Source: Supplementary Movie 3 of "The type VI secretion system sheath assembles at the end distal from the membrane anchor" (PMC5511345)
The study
The authors treat Vibrio cholerae with ampicillin, which turns the rod-shaped cells into large round spheroplasts, and use live fluorescence microscopy to study the T6SS, a nanomachine with a long contractile sheath that delivers proteins into neighbouring cells.

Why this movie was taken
It gives a large field of view of spheroplasts after 40 min in 500 μg/ml ampicillin, imaged on a 1% agarose LB pad. Each frame merges phase contrast with VipA-msfGFP (sheath subunit, green), ClpV-mCherry2 (the ATPase that acts on sheaths, red) and HADA (a blue fluorescent D-amino acid that labels peptidoglycan; the merge colours are not stated, but it is probably the blue here). Three 5 min series play one after another, numbered top right; the clock (min:sec) restarts for each. One frame every 10 s, so probably 31 frames per series. Field 50 x 50 μm; no scale bar seen.

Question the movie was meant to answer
What do VipA and ClpV signals do over time in ampicillin-treated cells, and how does this vary between cells?

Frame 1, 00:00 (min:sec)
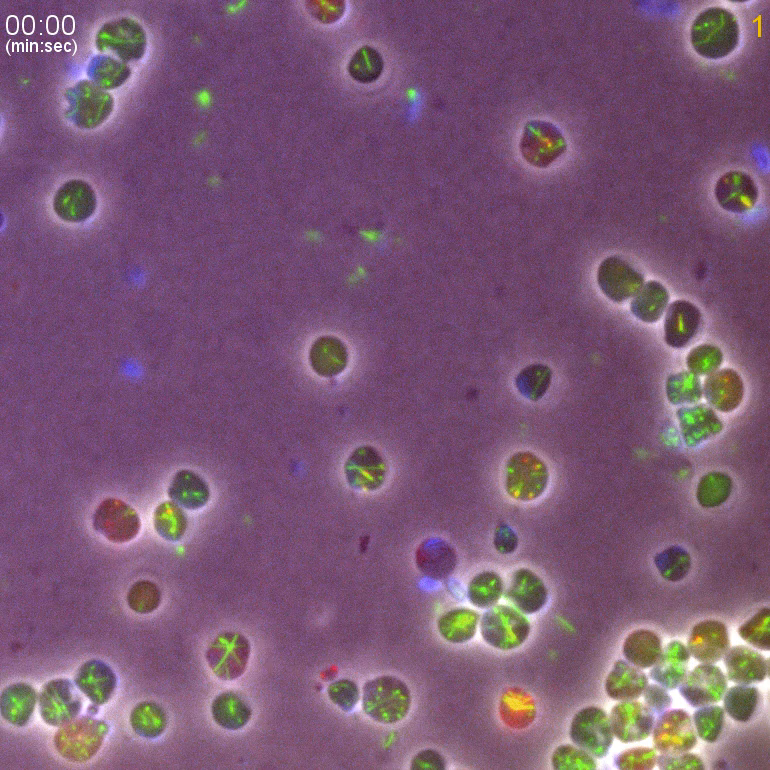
These Vibrio cholerae have lost their rod shape because ampicillin blocks the enzymes that cross-link peptidoglycan, while the cells' own wall-cutting endopeptidases keep working. In this species that gives viable spheres more often than prompt lysis (PMC4401780). Most single cells are now round bodies about 2-3 μm across. HADA, probably marking the old wall, persists only as patches on some cells and as loose fragments, as expected if the wall is cut locally and then degraded unevenly.

In the T6SS, VipA and VipB polymerise from a membrane-anchored baseplate into an extended sheath around an inner tube. Contraction fires the tube outward, and ClpV then unfolds the contracted sheath and recycles its subunits. In rods, a sheath can span the cell (PMC7545191), so the larger spheroplasts test what sets sheath length and whether the assembly, firing and recycling cycle survives wall loss.

Many cells already hold VipA sheaths: some have one straight rod, others several crossing rods, and a few reach nearly across the cell, longer than a normal rod is wide. Others show only short pieces, spots or diffuse VipA. ClpV is also uneven, diffuse in some cells and overlapping VipA in a few, probably on contracted sheaths. VipA fragments outside cells probably came from lysed neighbours. A single frame cannot show which sheaths are growing, stalled or being disassembled.

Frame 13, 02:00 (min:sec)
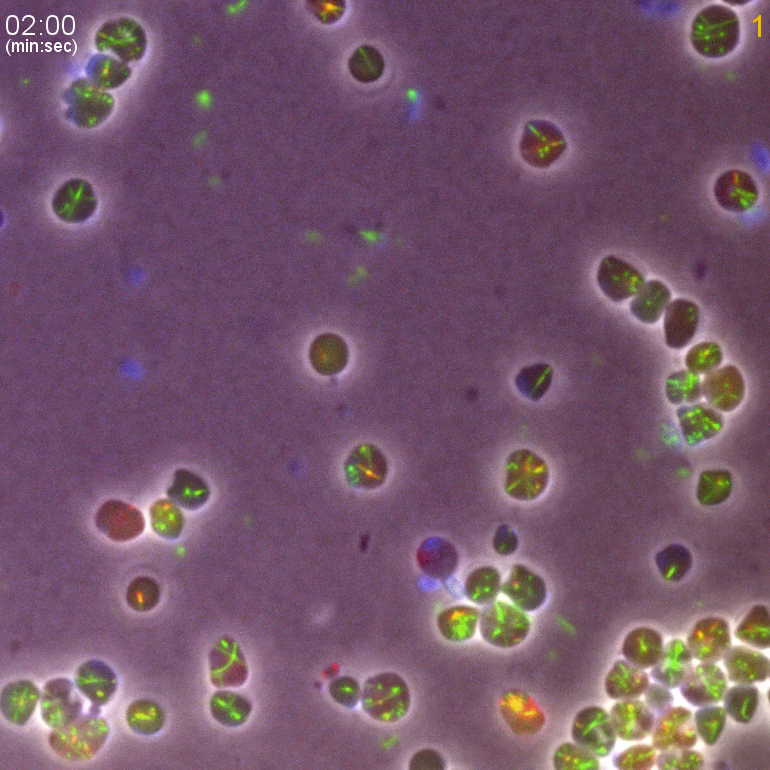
The sheath cycle still runs in many of these spheroplasts, so sheath assembly and disassembly do not require the rod shape. The clearest case is an isolated round cell. It builds a star of VipA sheaths by about 01:00 while its diffuse VipA dims; the sheaths condense, ClpV gathers on them by 01:30, and they are almost gone by 02:00 with the diffuse signal partly restored. This fits one pool of subunits moving into sheaths and out again.

A cell with almost uniform VipA at the start forms sheaths within about 40 s, and another replaces short pieces with long, crossing sheaths, so sheath length probably follows the larger cell's dimensions. In the chain of cells, a short, bright rod is marked by ClpV and disappears by about 00:50, consistent with a contracted sheath being taken apart. One small cell with a HADA patch ends with a short, bright rod, probably just contracted; in rods firing takes milliseconds, too fast to resolve here.

ClpV also gathers on a short VipA rod in a small, mostly diffuse cell. VipA fragments outside cells keep their pattern, probably because they lack active ClpV and ATP. Some cells are less active: one angular cell keeps many pieces, and a ClpV-rich one only clears a small VipA piece at its edge, briefly marked by ClpV, and is otherwise diffuse.

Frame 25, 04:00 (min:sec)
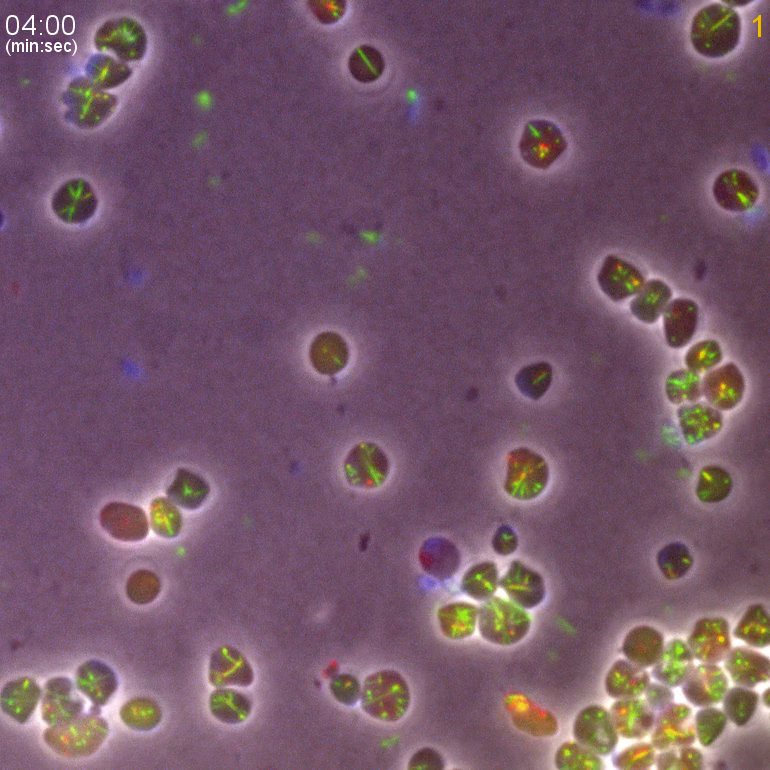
ClpV completes the cycle: contracted sheaths are cleared and their VipA apparently returns to a soluble pool. In the small cell whose rod had gathered ClpV, that rod is nearly spent at 02:10, a second ClpV-marked rod and thin VipA rods follow by about 02:20-02:30, and all are cleared by about 04:00. In the small HADA-patched cell, the bright rod gains ClpV around 03:20, then breaks down within about 40 s while VipA appears elsewhere in the cell, supporting the earlier guess that it had contracted. In a three-cornered cell with a HADA patch, a cell-spanning sheath becomes a shorter, brighter rod by 02:30, yet ClpV is visible on it only from about 03:30, so ClpV can lag contraction by about a minute. A cell at the edge of the large cluster repeats the sequence: ClpV-marked structures fade by 03:00, a faint VipA structure forms, ClpV returns, and only diffuse signal remains.

Assembly continues too. A cell in the group of four replaces spots with a cell-spanning sheath by about 03:00, then adds another. A lone sheath in an isolated cell brightens and reaches nearly the full cell width, about 2 μm, by 03:40 without obvious ClpV. It is probably extended and unfired, since extended sheaths are stable in the presence of ClpV (PMC5797969). The angular cell's pieces turn over only slowly, and the extracellular fragments hardly at all.

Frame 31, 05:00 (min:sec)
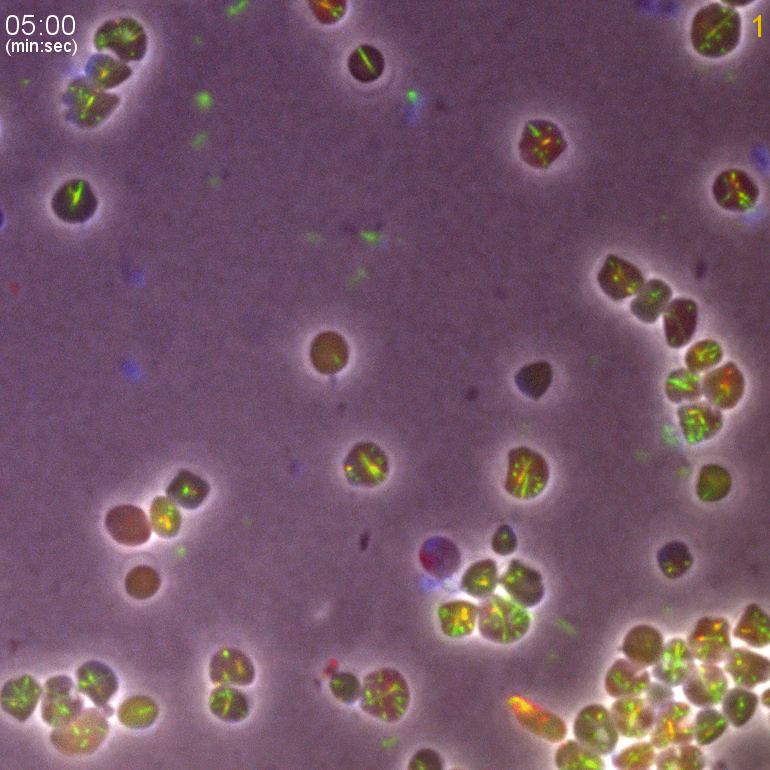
Many spheroplasts are now in the firing and recycling half of the cycle. In the group of four, one cell's long, ClpV-marked sheath condenses to a short rod by 04:20 and a compact spot by 04:30, and little is left by 05:00, so clearance takes under a minute. The three-cornered cell loses its last, faintly ClpV-marked rod by about 04:20. The cell that was almost uniform in VipA at the start of the series returns close to that state by 05:00, after ClpV spots mark its rods. In a larger cell, a curved bundle of joined sheaths condenses from about 04:10 into short ClpV-marked rods that fade. In another isolated cell, crossing sheaths give way to one short, thick rod between 04:40 and 05:00, probably just after contraction.

Assembly runs alongside: a cell in the chain grows a thin, cell-wide sheath by 05:00.

The lone, long-lived sheath shortens from about 2.0 to 1.5 μm after 04:20 and thickens, so it may have just fired. Clearance is not universal. A cell bright in both markers keeps a ClpV-coated VipA clump while it has stretched from round to elongated, the ClpV-rich diffuse cells still build nothing visible, and the angular cell keeps many pieces, some now ClpV-marked. Series 1 therefore shows cells out of step with one another, each apparently cycling its own subunit pool.

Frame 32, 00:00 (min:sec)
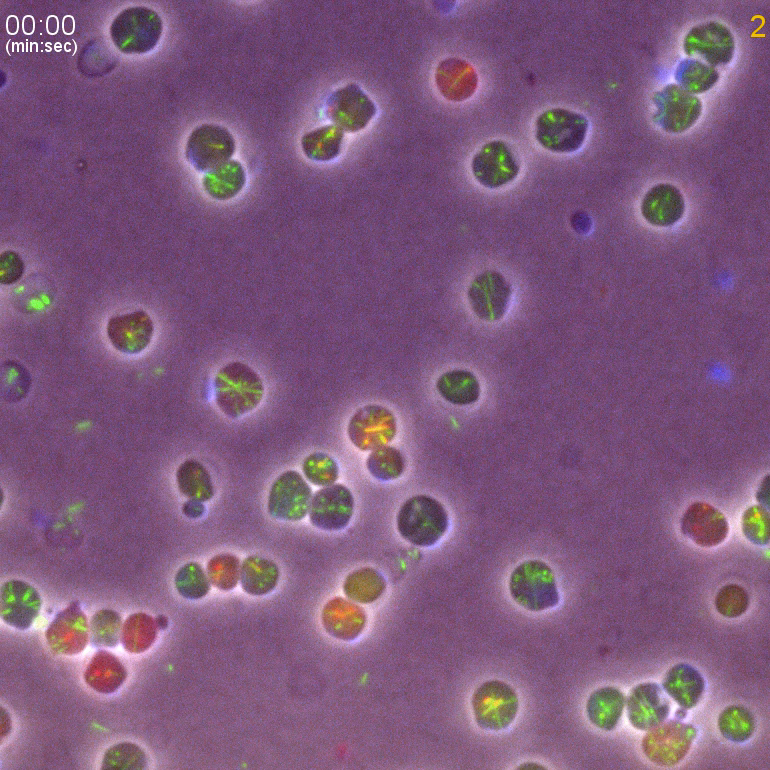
Many spheroplasts in this second field again hold several sheaths, so the activity is not limited to one patch of cells. The field changes here, so differences from the last frame are not ten-second events. The fields overlap by a strip about 12 μm wide: the HADA-patched trio, the isolated cell below it, a ClpV-rich cell, the small mostly diffuse cell and the bottom cluster all reappear. They carry exactly the sheaths they had at 00:00 of series 1, so this is the same moment seen in a neighbouring field. Those cells are not new evidence; the rest of the field is.

Among the new cells, two that are rich in ClpV each carry a long, straight VipA sheath while ClpV stays mostly diffuse. Abundant ClpV therefore does not prevent assembly, probably because extended sheaths recruit it poorly. Elsewhere, ClpV overlaps bright, short VipA rods, probably contracted sheaths. One cell of a close pair has only diffuse VipA, and a tiny HADA-marked body beside a small oval cell carries a VipA structure of its own.

Pale, apparently lysed cells still hold VipA clumps or fragments, supporting lysis as the source of extracellular pieces.

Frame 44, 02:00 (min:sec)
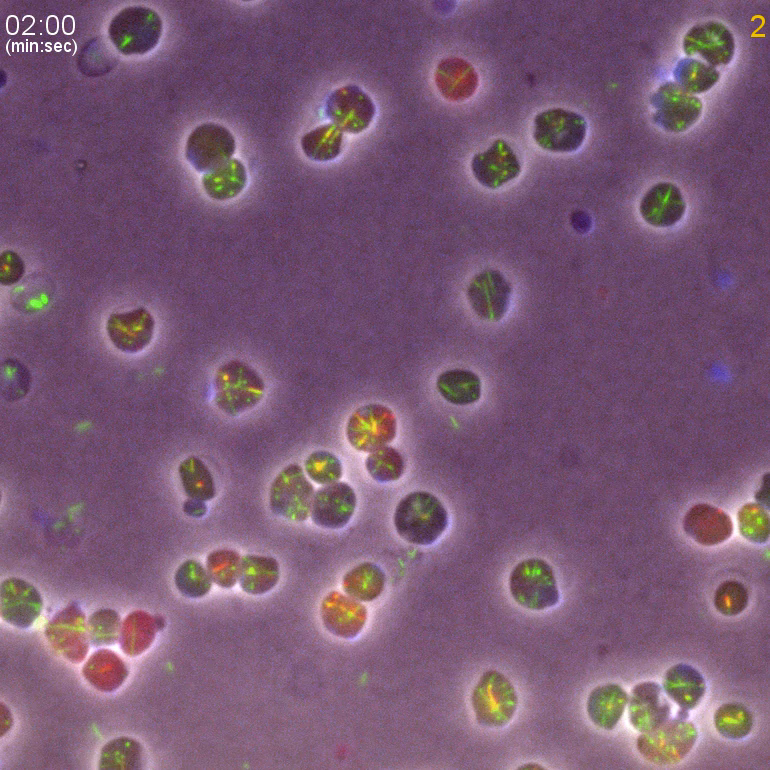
The full sheath cycle is caught within single cells here. The small oval cell beside the HADA-marked body clears a short ClpV-marked rod by about 00:30, then spans itself with thin, crossing VipA sheaths by about 00:50. One becomes a ClpV-marked rod at 01:30-01:40 and a compact spot by 01:50-02:00, so firing and most of the disassembly probably fit within a minute. Meanwhile another sheath shortens at the opposite end of the cell, so two machines run partly out of step in one cytoplasm. The HADA-marked body, hardly more than 1 μm wide, holds a VipA line that shortens after 01:30, so even a tiny compartment can carry a sheath.

The upper cell of the close pair starts with only diffuse VipA and now builds structures that ClpV joins from about 01:00. A diffuse cell can therefore be between cycles rather than inactive. Its ClpV-rich partner forms a long ClpV-marked rod, then breaks it into shorter pieces by 02:00. In a dumbbell-shaped pair, a VipA sheath runs into the neck between the two lobes by 01:50, so the lobes may share one cytoplasm.

By contrast, two ClpV-rich cells and one ClpV-poor cell keep long sheaths almost unchanged for two minutes. This strengthens the idea that extended sheaths resist ClpV, and suggests the wait before firing sets much of the variation between cells.

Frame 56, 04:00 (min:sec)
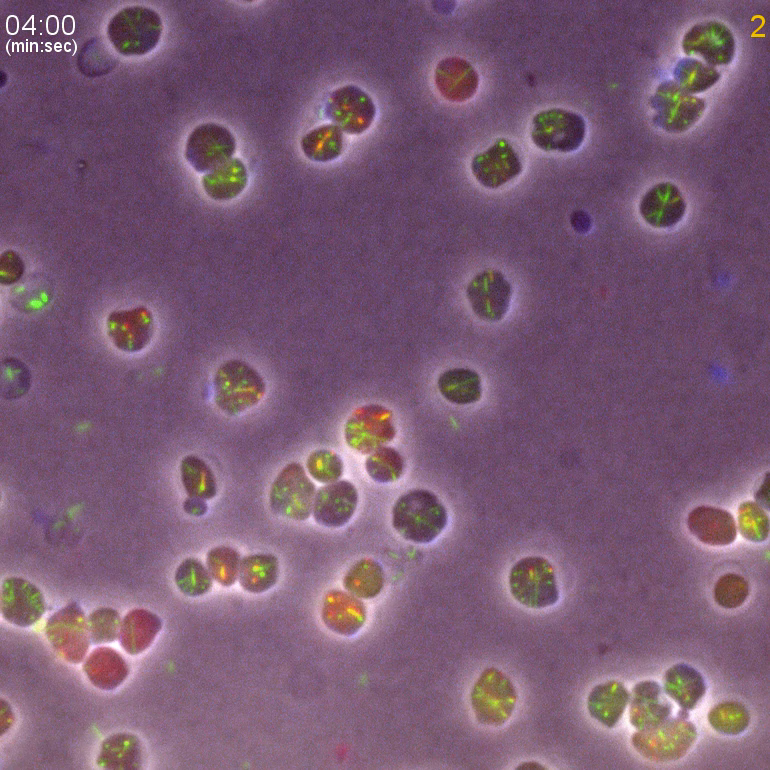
One spheroplast keeps assembling and firing, so a cell without rod shape can start again soon after disassembly. In the small oval cell, the ClpV spot is gone by 02:10 just as the rod at the other end gains ClpV and fades; a thin sheath is present by 02:20-02:30. The upper rod is ClpV-marked again around 03:40-03:50, and a lower one at 04:00. Several sheaths overlap, so no single cycle time can be read, but each end rearms within about two minutes, probably using recycled subunits, although stored VipA could contribute.

The ClpV-poor cell gives the sharpest firing event: its long sheath, still intact at 02:50, is replaced at 03:00 by two short rods on the same line with a gap between them, as if it, or two sheaths end to end, had contracted. Little ClpV follows and the rods remain. The dumbbell pair has a ClpV-marked rod lying through the neck at 02:20, which supports a shared cytoplasm.

The upper cell of the close pair ends diffuse with small VipA and ClpV spots, while its partner keeps several ClpV-marked rods. One cell in the chain of three forms a sheath by 02:40 and still holds it at 04:00. Two ClpV-rich cells also retain theirs; one of them comes to enclose a small dark body at its edge, probably an old envelope remnant. VipA clumps in the lysed cell hardly change.

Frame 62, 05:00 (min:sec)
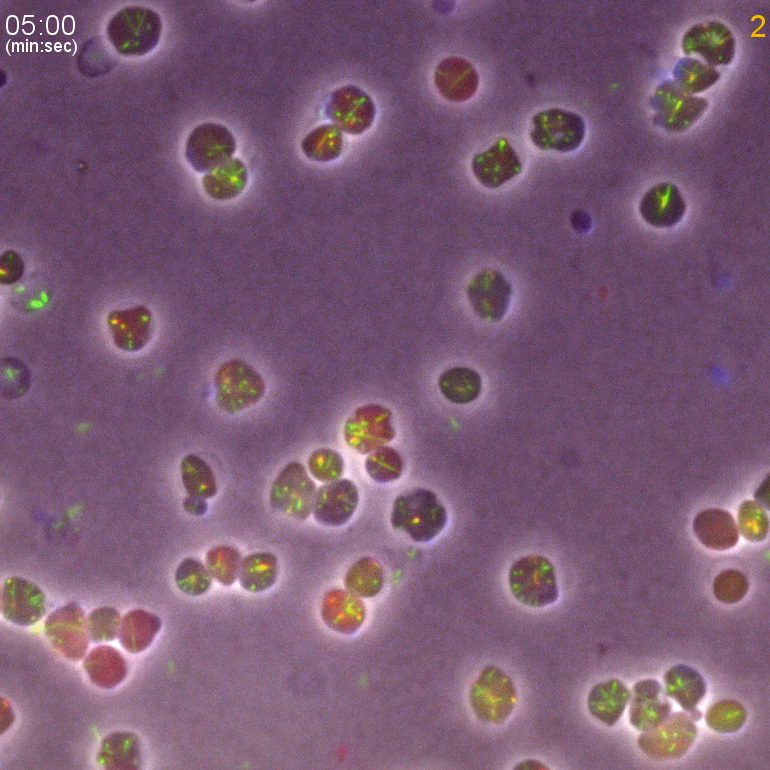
Repeated turnover continues in single spheroplasts, and the faster steps stand out. In the small oval cell, the ClpV-marked rod breaks up by about 04:30, a small VipA structure is left or rebuilt at the same end by 04:40, and ClpV is on it by 05:00, so brief, nearly diffuse pauses are normal. The upper cell of the close pair also restarts, losing its last ClpV spot by 04:20 and then gaining VipA spots.

ClpV clears the bright rod in the middle cell of the chain by about 05:00, leaving ClpV patches, and thins one in a ClpV-rich cell of the central cluster without finishing it. The latter's neighbour shows a clear cell-spanning sheath. In the ClpV-poor cell, the two short rods left by contraction blur and fade where they lie from about 04:20, roughly two minutes after they formed, so scarce ClpV may slow recycling there. A large, lobed cell shows the firing phase: its thin sheath condenses after 04:20 into a compact ClpV-marked spot by 04:50.

The two ClpV-rich cells with long, straight sheaths still have them at 05:00, although VipA signal has dimmed across the field, at least partly through bleaching. They have held those sheaths for the whole series, whereas active neighbours assembled and cleared several.

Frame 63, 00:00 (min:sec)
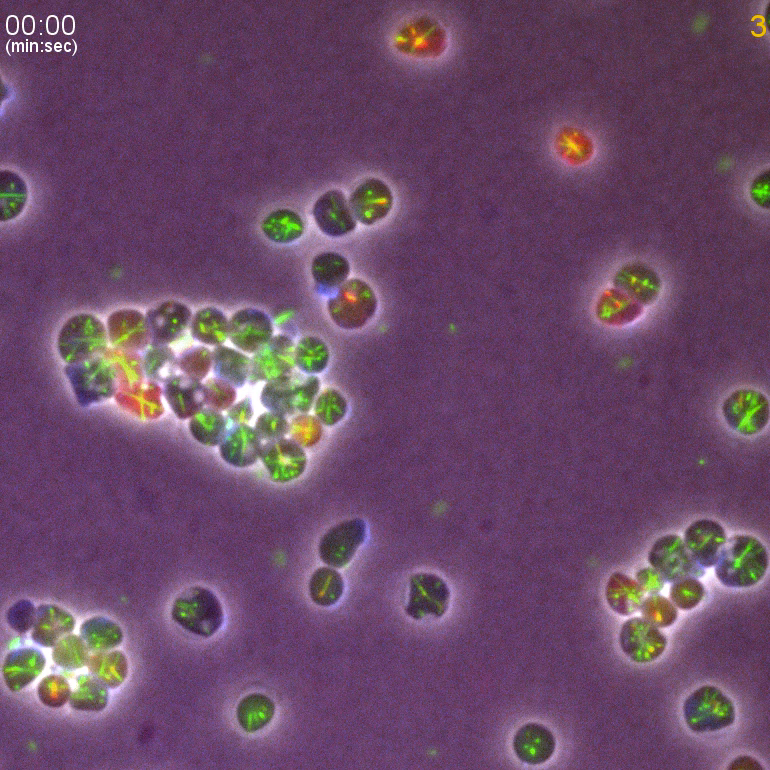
The T6SS is also active in this third field, where nearly every spheroplast holds VipA structures. I can match no cell to series 2, so nothing here is a ten-second change. This start point instead shows that assembly is widespread across the treated population.

Many cells sit in a tight cluster of roughly two dozen, pressed against one another, yet isolated cells carry sheaths too, so neighbour contact does not seem necessary for assembly. In the outermost large cell of the right-hand group, a sheath crosses most of a roughly 3 μm body, again fitting length set by cell size. Other cells pack in several crossing sheaths.

ClpV-rich cells at the cluster's edge hold long VipA sheaths, while short ClpV-marked rods, probably contracted, appear in a few cells, including one beside a HADA patch. A pear-shaped cell keeps HADA at its narrow tip, where leftover wall probably resists rounding.

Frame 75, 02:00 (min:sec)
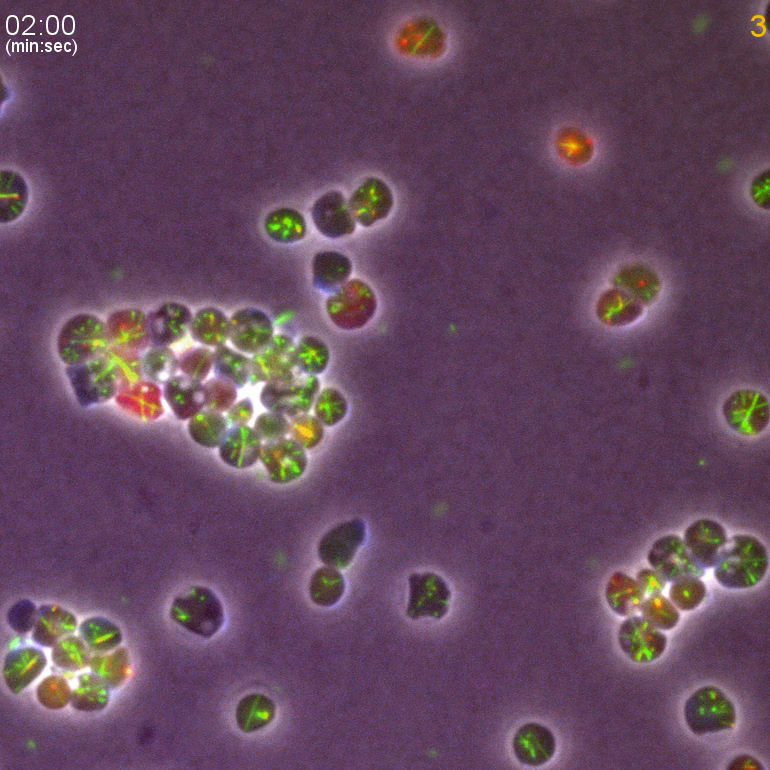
Individual spheroplasts clear contracted sheaths while their neighbours build new ones, so the T6SS cycle runs out of step in this field too. Inside the large cluster, one small ClpV-rich cell gains a ClpV-marked rod by 00:20; it shortens to a spot by about 01:20 and is cleared by about 01:50. The upper cell of the right-hand pair also loses its rod by 01:10, but a ClpV focus stays in place after the VipA has gone, so a ClpV spot alone need not mean disassembly is under way. The small cell below the pear-shaped one loses its rod and then regains short VipA pieces.

Assembly balances this. In an isolated cell that began with short, parallel VipA pieces, a thin sheath lengthens from a stub at about 00:50 to span the cell by 01:40, beside a thick rod that has probably contracted and gains ClpV by 02:00. Another isolated cell grows a thin sheath among its spots.

Abundant ClpV alone still does not trigger disassembly: the ClpV-rich cell at the cluster's edge keeps its crossing sheaths throughout. Another edge cell holds a thick, ClpV-coated VipA mass that narrows and changes angle but stays bright to 02:00; it probably contains several bundled sheaths, so the clearance time of one sheath cannot be read from it. A concave, many-cornered cell replaces its sheaths rapidly without rounding up.

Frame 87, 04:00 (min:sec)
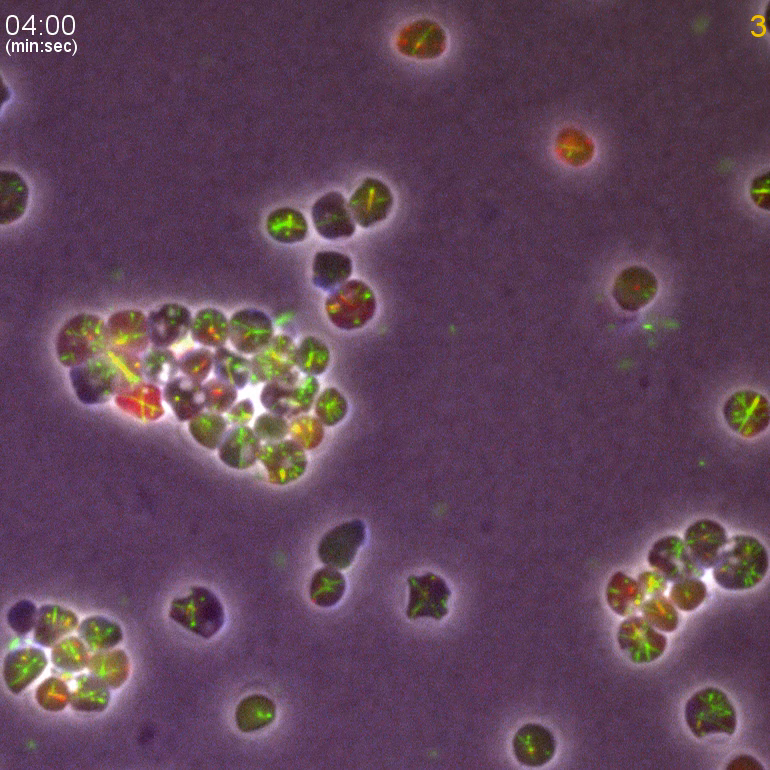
Wall-weakened spheroplasts can still fail, and one now bursts while its T6SS is assembled. The lower, ClpV-rich cell of the right-hand pair is intact at 03:40; by 03:50 its body and ClpV are gone, leaving scattered VipA pieces beside an intact partner. That is direct evidence that lysis produces extracellular fragments: some sheath material stays polymerised while soluble protein disperses. Turgor bursting the unsupported membranes is the likely cause.

Contraction itself is nearly caught in an isolated cell. Its long sheath shortens from about 2.4 μm to roughly 1.5 μm between 02:40 and 03:00, condenses with ClpV around 03:20-03:30 and is gone by 03:40. Its thick rod shrinks to small pieces, and the diffuse VipA rises slightly, as expected if subunits are released.

The cycle continues elsewhere. In the large cluster, the small ClpV-rich cell that cleared its rod earlier starts a second round: ClpV-marked rods appear by 03:20 and shorten by 04:00. Its small neighbour's long, thin sheath condenses around 03:20-03:40 and then gains ClpV. The edge cell's thick mass breaks into clumps from about 02:20, but a bright VipA clump remains at 04:00.

The cell below the pear-shaped one rebuilds long, crossing sheaths, and the ClpV-rich edge cell still keeps its own.

